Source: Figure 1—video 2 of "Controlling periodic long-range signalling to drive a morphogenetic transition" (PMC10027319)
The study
The authors image cAMP signalling and movement of Dictyostelium cells after starvation, at single-cell resolution over a large population, and combine this with optogenetics, physical perturbation and mathematical modelling.

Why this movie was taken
It is part of the basic description of unperturbed cells. AX3 cells carry Flamindo2, a cAMP sensor that dims as internal cAMP rises, and H2B-mCherry, a nuclear marker used for tracking. Starved cells lie between an agar slab and glass. The single panel is a plot computed from widefield images, not raw fluorescence: each circle is one tracked cell, its fill colour is the inferred internal cAMP (red high, blue low; the sensor's inversion is already accounted for), and arrows show cell motion. The printed clock runs from 04:00:00 to 08:00:00 (h:min:s), taken as time after starvation; the caption says 2 to 8 h. Images were taken every 5 s (caption) or 4 s (methods); the spacing of movie frames is not stated. Scale bar 100 µm; field about 1.2 mm wide.

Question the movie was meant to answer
How do the internal cAMP level, movement and spatial arrangement of individual cells behave over the hours after starvation?

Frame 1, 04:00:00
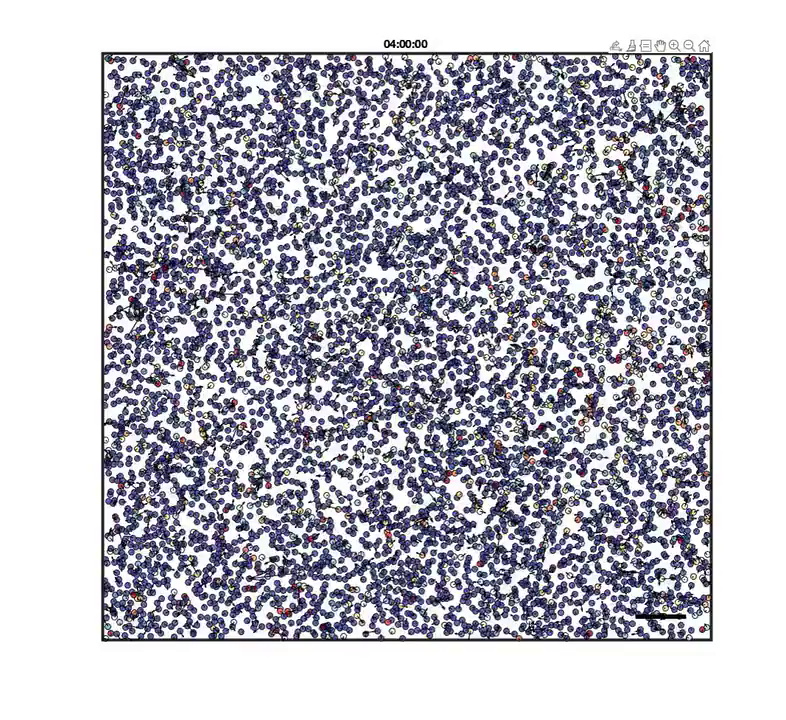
These are starved Dictyostelium amoebae, single cells preparing to become a multicellular body by signalling with cAMP. In work on this species, extracellular cAMP binds the receptor cAR1 and activates adenylyl cyclase ACA. The cell's internal cAMP rises, some is secreted to excite neighbours, and then the receptor pathway adapts while phosphodiesterases clear the signal. This relay of firing and refractory periods carries waves through the population, and cells crawl toward the oncoming wave, gathering into streams and mounds. Flamindo2 reports each cell's internal cAMP and the H2B-mCherry nucleus its position, so the experiment can ask when isolated firing becomes collective waves, and how waves and cell arrangement shape each other.

At 4 h the population is mostly at rest and not yet aggregating. Thousands of cells form a fairly even carpet with only small gaps, and nearly all have low cAMP. Cells with raised cAMP are scattered singly or in small groups, somewhat more often on one side of the field, but they form no continuous band or spiral. Motion arrows are mostly short and share no obvious direction, as expected without a common gradient. The scattered high cells may be firing sporadically, but weak sensor expression or measurement noise could look the same in one frame.

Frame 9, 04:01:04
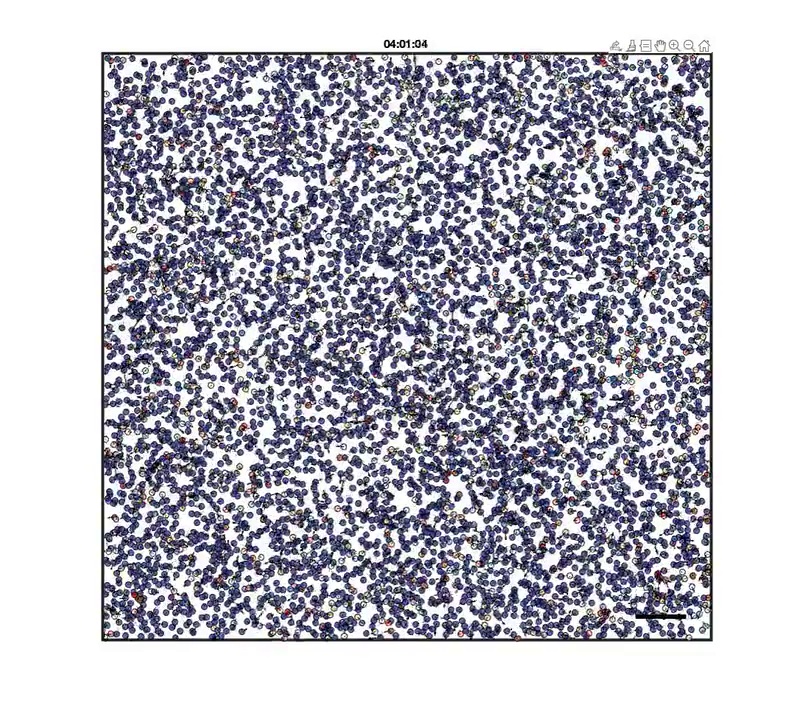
The population remains below collective firing and is, if anything, settling: over about a minute no cAMP wave starts or crosses the carpet, and the share of raised cells falls by more than half. In aggregating Dictyostelium, a relayed wave typically travels a few hundred micrometres per minute, so one passing through should have shifted a band of raised cells across a good part of this field. Instead, the loose excess on one side fades where it stood, to about a third of its level, without moving on into neighbouring cells. It may be the tail of a pulse that passed near that edge before the record began.

A few cells or pairs stay high throughout, while others drop to baseline and new ones appear elsewhere. The persistent ones may be poor sensor expressers or unhealthy cells. The transient ones could be brief, unrelayed firing, though measurement noise remains possible. If they are firing, their secreted cAMP is probably degraded or too dilute to excite neighbours whose cAR1 and ACA levels are still rising.

The carpet's gaps and clumps are largely preserved, and arrows still lack a common direction, so there is no sign of chemotaxis yet.

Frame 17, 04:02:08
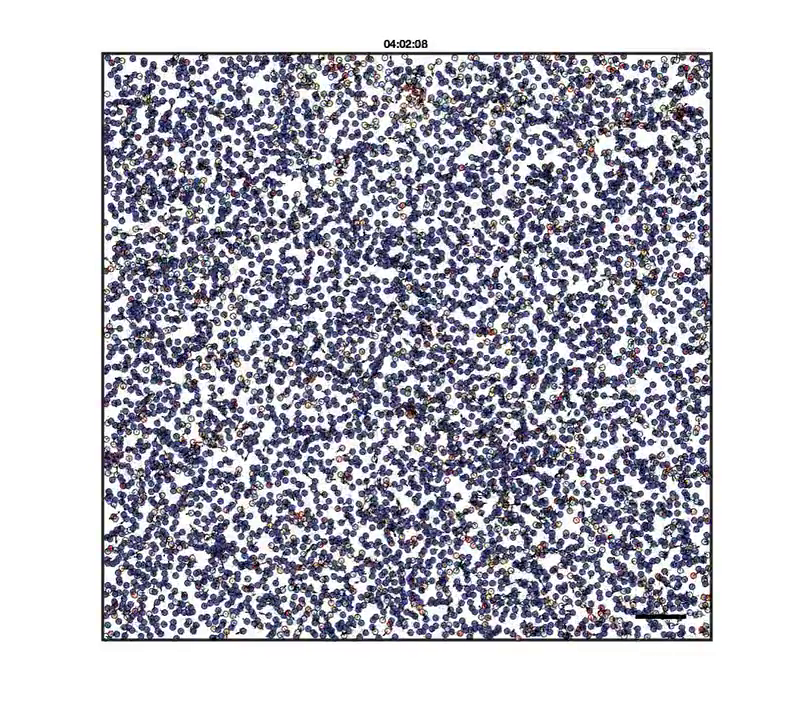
Small groups of neighbouring cells now raise their cAMP together, an early hint of local coupling, though most of the carpet stays at rest. The clearest is a knot of cells near one edge of the field, roughly 50 µm across. Some cells there were already modestly raised a minute ago, a few were high halfway through, and now several are strongly high, with moderately raised cells around them. Another small group has risen nearer the adjacent corner, while one in the opposite part of the field peaked midway and has partly faded.

Such a rise over about a minute fits ACA activation, and the partial fading fits adaptation and cAMP breakdown. Neighbours may be exciting one another through secreted cAMP, but chance clustering or cells crowding together could also give these patches. None has yet spread across the carpet as a wave, so these frames leave open whether relay reaches beyond a few cell diameters; the moderately raised cells around the main knot hint that it may. Arrows still show no shared direction, so any local gradients are not yet guiding cells collectively.

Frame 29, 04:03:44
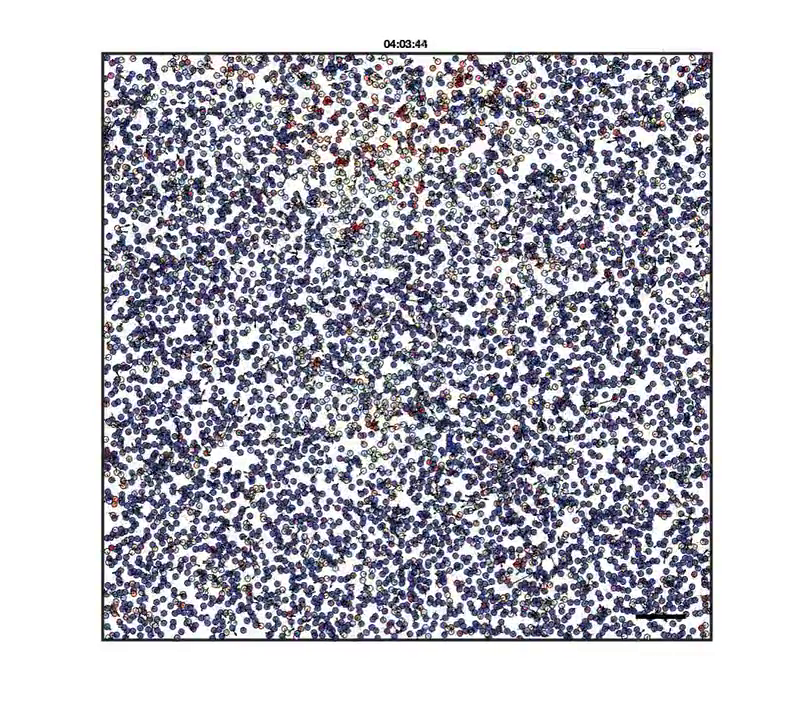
Cells near one edge of the field are now relaying cAMP: the small knot has grown into a ragged patch about 500 µm wide, reaching well beyond a few cell diameters. Raised groups along the edge enlarge and join, and their inner front advances at roughly 150 µm per minute. Moderately raised cells at the front become strongly high about half a minute later, fitting secreted cAMP binding cAR1 and activating ACA in successive neighbours. The source may lie at this edge or just outside the field.

Cells with low cAMP remain mixed through the patch, perhaps because some are not yet excitable or have already fired and adapted. The nearby corner group faded without spreading. In the last half minute, a separate patch rose mid-field, beyond a belt of resting cells, so it is probably an independent focus. Arrows still show no clear collective turn toward either patch.

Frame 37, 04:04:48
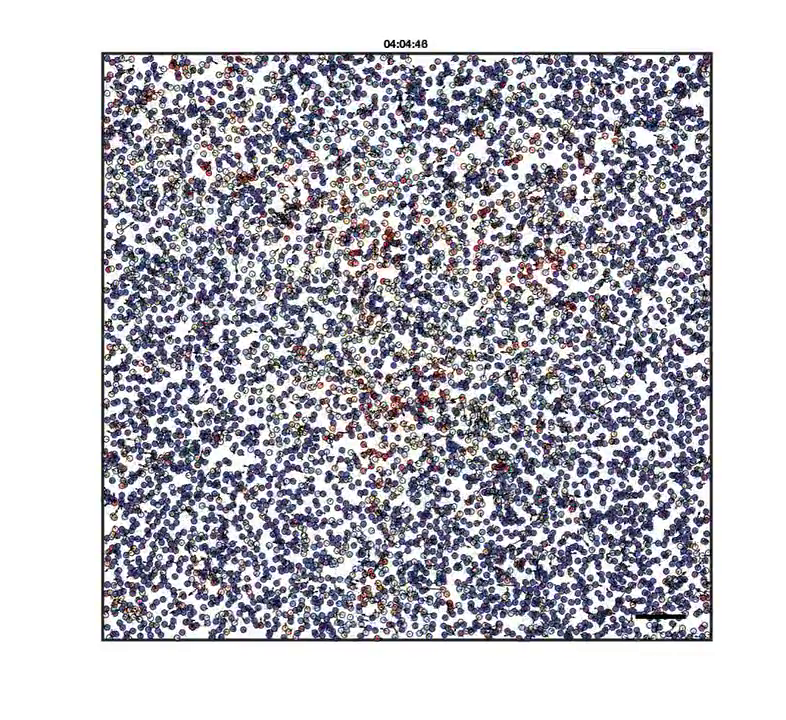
The population now carries a true travelling wave of cAMP. Cells next to the edge where the patch began have largely fallen back to low cAMP, while the raised zone has moved inward as a broken arc, its front advancing nearly 200 µm in about a minute. A rise followed by recovery behind the front fits ACA activation by relayed cAMP, then adaptation and breakdown of the signal. Recovered cells are probably refractory for now, which would keep the wave moving outward, though these frames cannot test that.

The mid-field focus also proves able to recruit neighbours: its cells became strongly high within half a minute, and moderately raised cells now fill much of the former resting belt, so the two regions nearly meet. Another small group is rising near the opposite edge. The arc's gaps suggest that excitability is still uneven between cells. Arrows show no clear shared turn toward the wave, and the carpet has not begun to stream.

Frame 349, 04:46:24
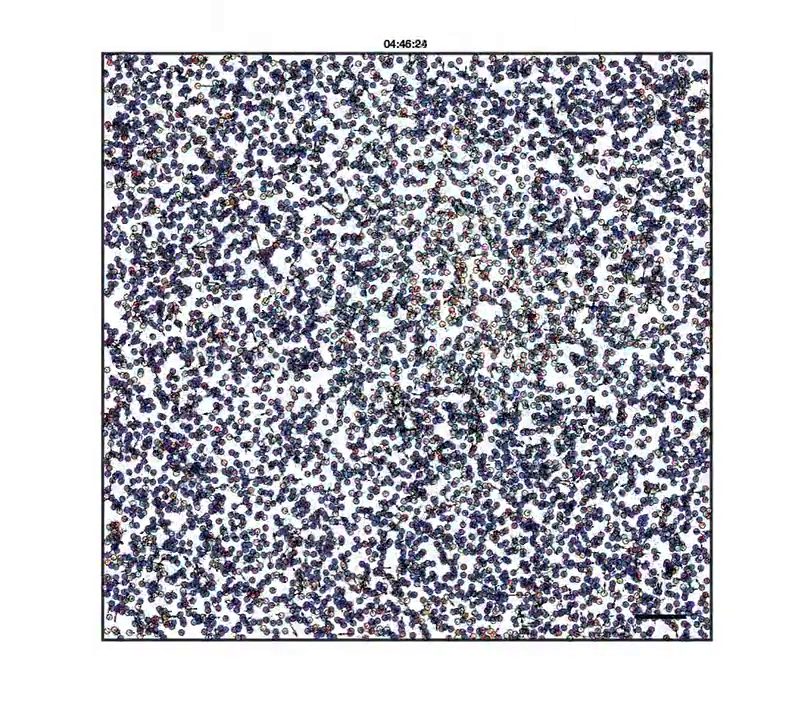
The population has matured over about 40 minutes from patchy relay to collective firing, through a series of pulses 8 to 11 minutes apart, each recruiting more cells. Only about a quarter of cells in a typical area fired strongly in the first pulse, against roughly four in five now. Sources have shifted too: the mid-field focus fired again about 6 minutes after its first burst but stayed local, and two later waves swept up from the edge opposite the first. The latest pulse starts from an almost uniformly resting carpet. cAMP rises from one side, the adjoining edge and an opposite corner, and the fronts sweep inward at roughly 330 µm per minute, about twice the early speed. They merge in the interior, and only a faint residue remains where they met. Each region stays raised for under two minutes.

No wave re-emerges beyond the collision, which supports the refractory state I could only presume before. The fuller response probably reflects rising cAR1 and ACA; in other work cAMP pulses themselves induce the receptor gene carA (PMC10730084).

Aggregation still lags behind signalling: the carpet shows no streams or mounds. Cells shift only very slightly toward an oncoming front, a few tenths of a micrometre per minute on average, and gain no lasting drift.

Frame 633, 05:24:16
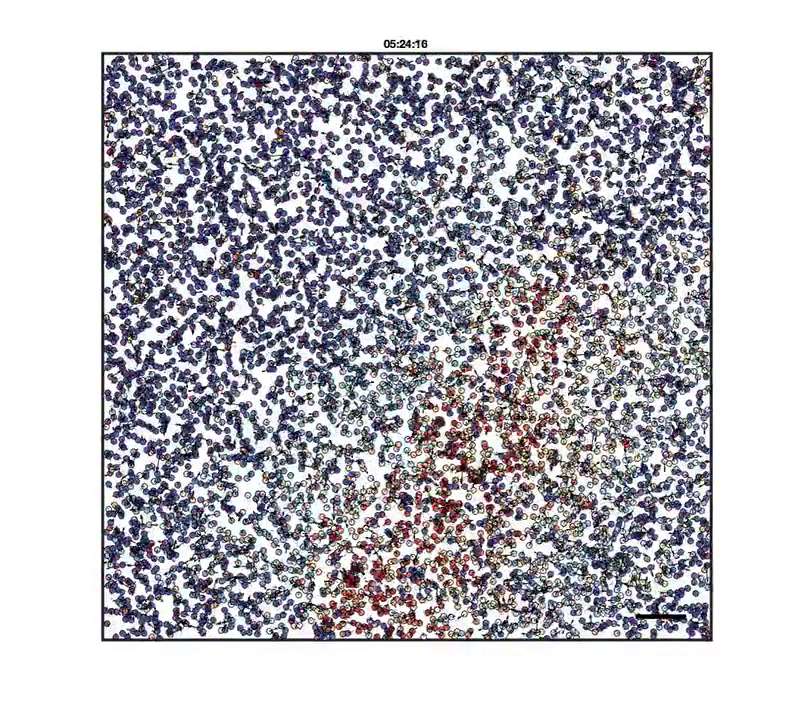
The population now carries an organised train of cAMP waves, driven by a faster source. One wave leaves through one side and its lower corner as the next enters from the opposite upper corner, crossing as a broad diagonal band at roughly 240 µm per minute. Successive waves follow similar paths about 6 minutes apart, so a persistent source, a pacemaker or rotating spiral, probably lies outside the field. It took over after about 05:08 from the converging fronts, which recurred every 8 to 9 minutes; the rapid rhythm probably displaced the slow one by reaching cells first.

Cells recover behind the band and stay low until the next wave, as expected if adaptation and cAMP breakdown restore excitability between pulses. The band's upper end weakens before the far corner, and the preceding wave also broke near there, leaving a free end. Parts of that corner have responded only weakly to both waves, so the shorter interval may be outrunning recovery there, or its cells may be less excitable. Incomplete recovery could also explain why these waves travel more slowly than the earlier, rarer ones.

Movement is now weakly coupled to the wave: where cAMP is rising, cells drift toward the source at about 0.6 µm per minute on average, and hardly at all at rest. Net displacement is still tiny, and the carpet lacks streams or mounds.

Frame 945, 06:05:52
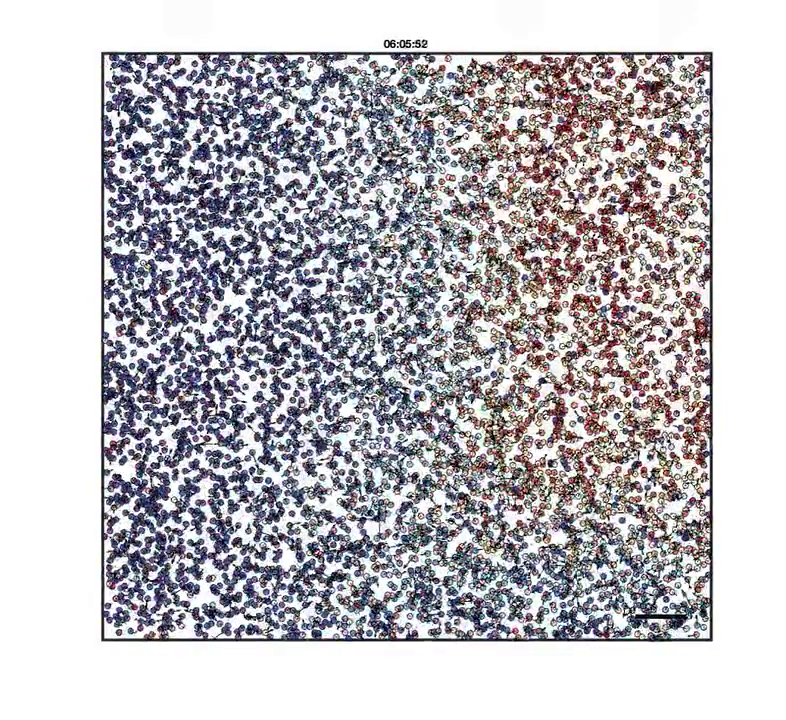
The population now relays cAMP faster and more completely. Each wave enters from one side and crosses as a broad, nearly straight front at roughly 350 µm per minute, against about 240 before. Almost every cell fires, with only scattered low cells inside the band, and recovers within about two minutes. Much of this gain came while waves still arrived every 6 minutes, so it is not bought by longer rest. It probably reflects further maturation of cAR1 and ACA, which would let neighbours reach threshold sooner.

Successive waves now come about 5.6 minutes apart, slightly closer than before. The source again lies outside the field, but it has moved or another has taken over. The front runs ahead along the lower edge, where cells also recover first; the preceding wave left a similar low corner, suggesting a repeated path.

Cells where cAMP is rising drift toward the source at roughly 0.7 to 1 µm per minute, against almost nothing in resting cells ahead, as chemotaxis up the leading edge of the wave predicts. Each wave therefore moves the population only a micrometre or so, and the carpet remains even, without streams or mounds: the cells are guided, but not yet gathered.

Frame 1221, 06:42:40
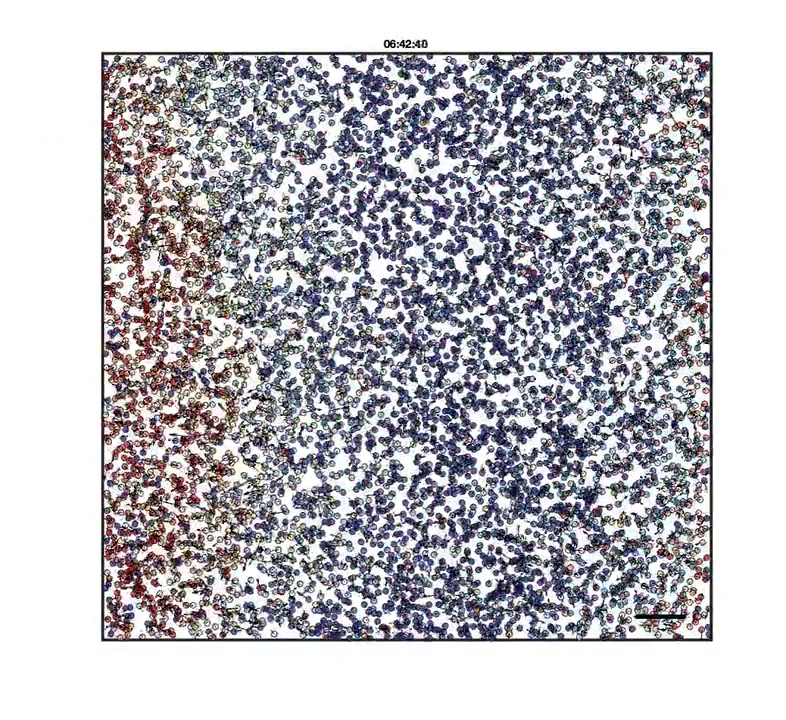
The population has settled into a regular relay rhythm, and maturation no longer seems to be speeding its waves. The cAMP front crosses at roughly 325 µm per minute, slightly slower than before. Nearly every cell fires, stays high for somewhat under two minutes and then recovers. Waves now follow at about 4.6 minutes, a full minute closer than at 06:05, the interval having shortened steadily, so cells still regain excitability in time but with less rest. That shorter rest may be what slows the front.

The next front enters while the margin on the far side is still recovering, giving a wavelength of about 1.5 mm. Each front is nearly straight, its upper end lagging slightly, and successive waves repeat this shape. A stable source, probably a distant spiral or pacemaker, therefore remains outside the field; a rotating spiral that speeds up would give just such a smoothly shortening interval.

Chemotaxis is strengthening. Cells drift toward the source at about 1.4 to 2 µm per minute as cAMP rises, against 0.2 to 0.5 shortly before a wave, and slow gradually after its peak rather than turning back. Net movement now reaches nearly 1 µm per minute, several times that at 06:05. Cells are slightly clumpier, with more open gaps, but they have formed no streams or mounds.

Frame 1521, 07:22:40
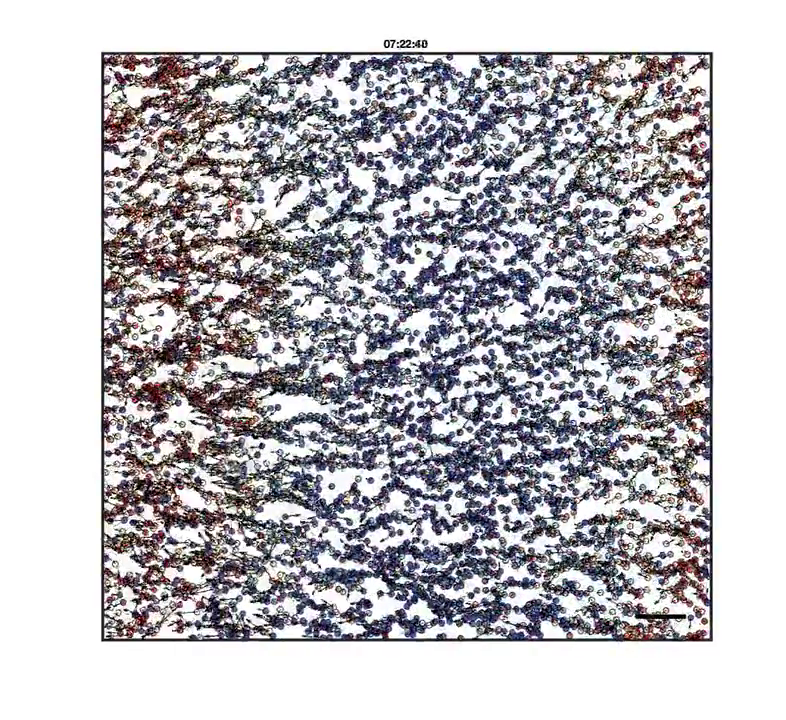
The cells have begun to stream. Over 40 minutes the even carpet has broken into many short chains, a few cells wide, separated by open lanes and lying mostly along the axis on which the waves travel; most of this change came in the last quarter of an hour. This is the first clear sign that repeated waves are rearranging the cells, though no mound has formed in the field.

Signalling has changed less. Waves still enter from the same side and most cells fire and recover, but the now ragged front moves at about 270 µm per minute, clearly slower than before. The interval shortened to about 4.4 minutes around 07:05 and is about 4.7 for the wave now entering. The longer rest has not restored wave speed, so the loosening carpet itself may be slowing relay.

The cells now travel toward the source throughout the cycle, at about 3 to 4 µm per minute where cAMP is rising, with long arrows mostly along the wave axis, and still at nearly 2 between waves. This fits chemotaxis toward the oncoming wave, as known for the rising phase (PMC6478855), with persistence between waves. Secreted cAMP probably also draws cells toward neighbours ahead, with adhesion helping hold the chains; in other work the adhesion gene csbA is switched on as collective chemotaxis begins (PMC10730084).

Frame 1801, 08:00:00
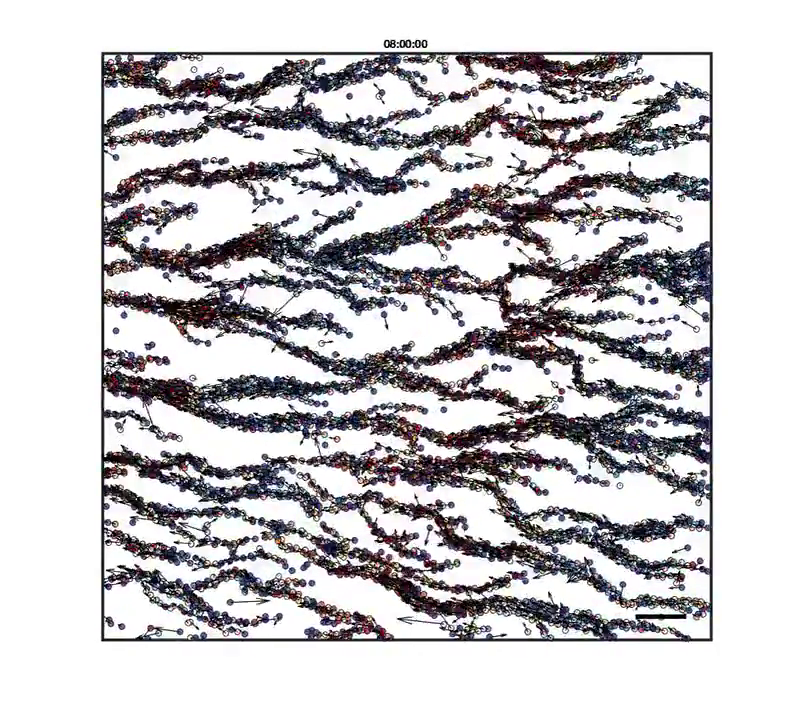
The cells have gathered into continuous streams. Over about 37 minutes the short chains have joined into branching cords, often several cells wide, leaving wide lanes with only stray cells. Tributaries mostly merge toward the side from which the waves come, and many readable arrowheads point that way. The cells travel toward that side at roughly 2.5 to 3 µm per minute, now almost steadily, whether cAMP is rising or at rest. Chemotaxis thus seems to have passed from steps in time with the waves to a continuous flow, perhaps because cells in contact stay polarised and follow one another, toward an aggregation centre outside the field.

Relay continues within the streams, but its rhythm has changed. The same segments fire again after about 4 minutes, against 4.7 before, and raised zones advance more slowly, at roughly 200 µm per minute. Crests now lie only about 700–800 µm apart. Probably the outside source, perhaps a spiral, now cycles faster; in other work the period likewise shortens from about 8 to 2–3 minutes during aggregation (PMC6478855). Waves may slow because cells have less time to recover, because the streams change conduction, or both. Raised segments still line up across streams despite the gaps, suggesting a shared source or cAMP diffusing between them.

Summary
Starved Dictyostelium cells signal by relay: in known biology, cAMP binds cAR1, activates ACA and is secreted to neighbours, and adaptation and breakdown then reset each cell. At 04:00 most cells rested in an even carpet. A patchy relay spread from 04:02 and became a travelling arc by 04:04:48. Pulses then came every 8–11 minutes, each recruiting more cells, until by 04:46 most fired and colliding fronts died out, as refractory cells predict. After about 05:08 a faster source outside the field took over, sending waves every 6 minutes at about 240 µm per minute. They reached about 350 at 06:05, probably as cAR1 and ACA matured, then slowed as the interval shortened to 4.4 minutes near 07:05. Chains along the wave axis appeared by about 07:12. By 08:00 cells formed branching streams flowing toward the wave source, firing every 4 minutes with waves of about 200 µm per minute. No mound formed in the field.

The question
The movie answers it well. Individual cells go from sporadic firing to collective pulses, then to regular waves whose interval shortens from about 9 to 4 minutes, with a brief lengthening to 4.7 around 07:20. Arrangement changes late, from carpet (06:42) through chains (07:22) to streams (08:00). Movement changes in between: average drift toward the source, confined at first to rising cAMP, grows from a few tenths of a micrometre per minute at 04:46 to 0.6 at 05:24, 1.4–2 at 06:42 and 3–4 at 07:22, and by 08:00 it is nearly continuous. These are population averages, probably underestimated; long single trajectories are not followed. The movie begins at 4 h, shows no source, and cannot establish what causes what. In the study's wide-field recording, rotating spirals form and become the aggregation centres, so a spiral is a likely source here.

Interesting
1. Guidance precedes gathering. Cells step toward the wave in an even carpet for about two hours, and some 30 pulses pass before chains appear. The early steps are too small to gather cells; streams may need faster steps, persistence between waves, or adhesion. The delay is clear, its cause uncertain. Starting optogenetic pulses at different ages would separate pulse number from developmental time.

2. Wave speed does not follow firing rate alone. It fell when the interval first dropped to 6 minutes, rose by about half while the interval stayed near 6, and later declined as intervals shortened. Yet when the interval lengthened from 4.4 to 4.7 minutes during streaming, speed did not recover. Rest time, maturation and cell arrangement probably all contribute. Pacing carpets and streams at matched periods would distinguish these.

3. Raised zones stay aligned across neighbouring streams despite open lanes, forming bands across the whole field. cAMP may diffuse across, or a shared source may simply keep streams in phase. I am fairly sure of the alignment, not of its cause. Firing one stream optogenetically, with and without added phosphodiesterase or a barrier in the lane, would test for coupling.

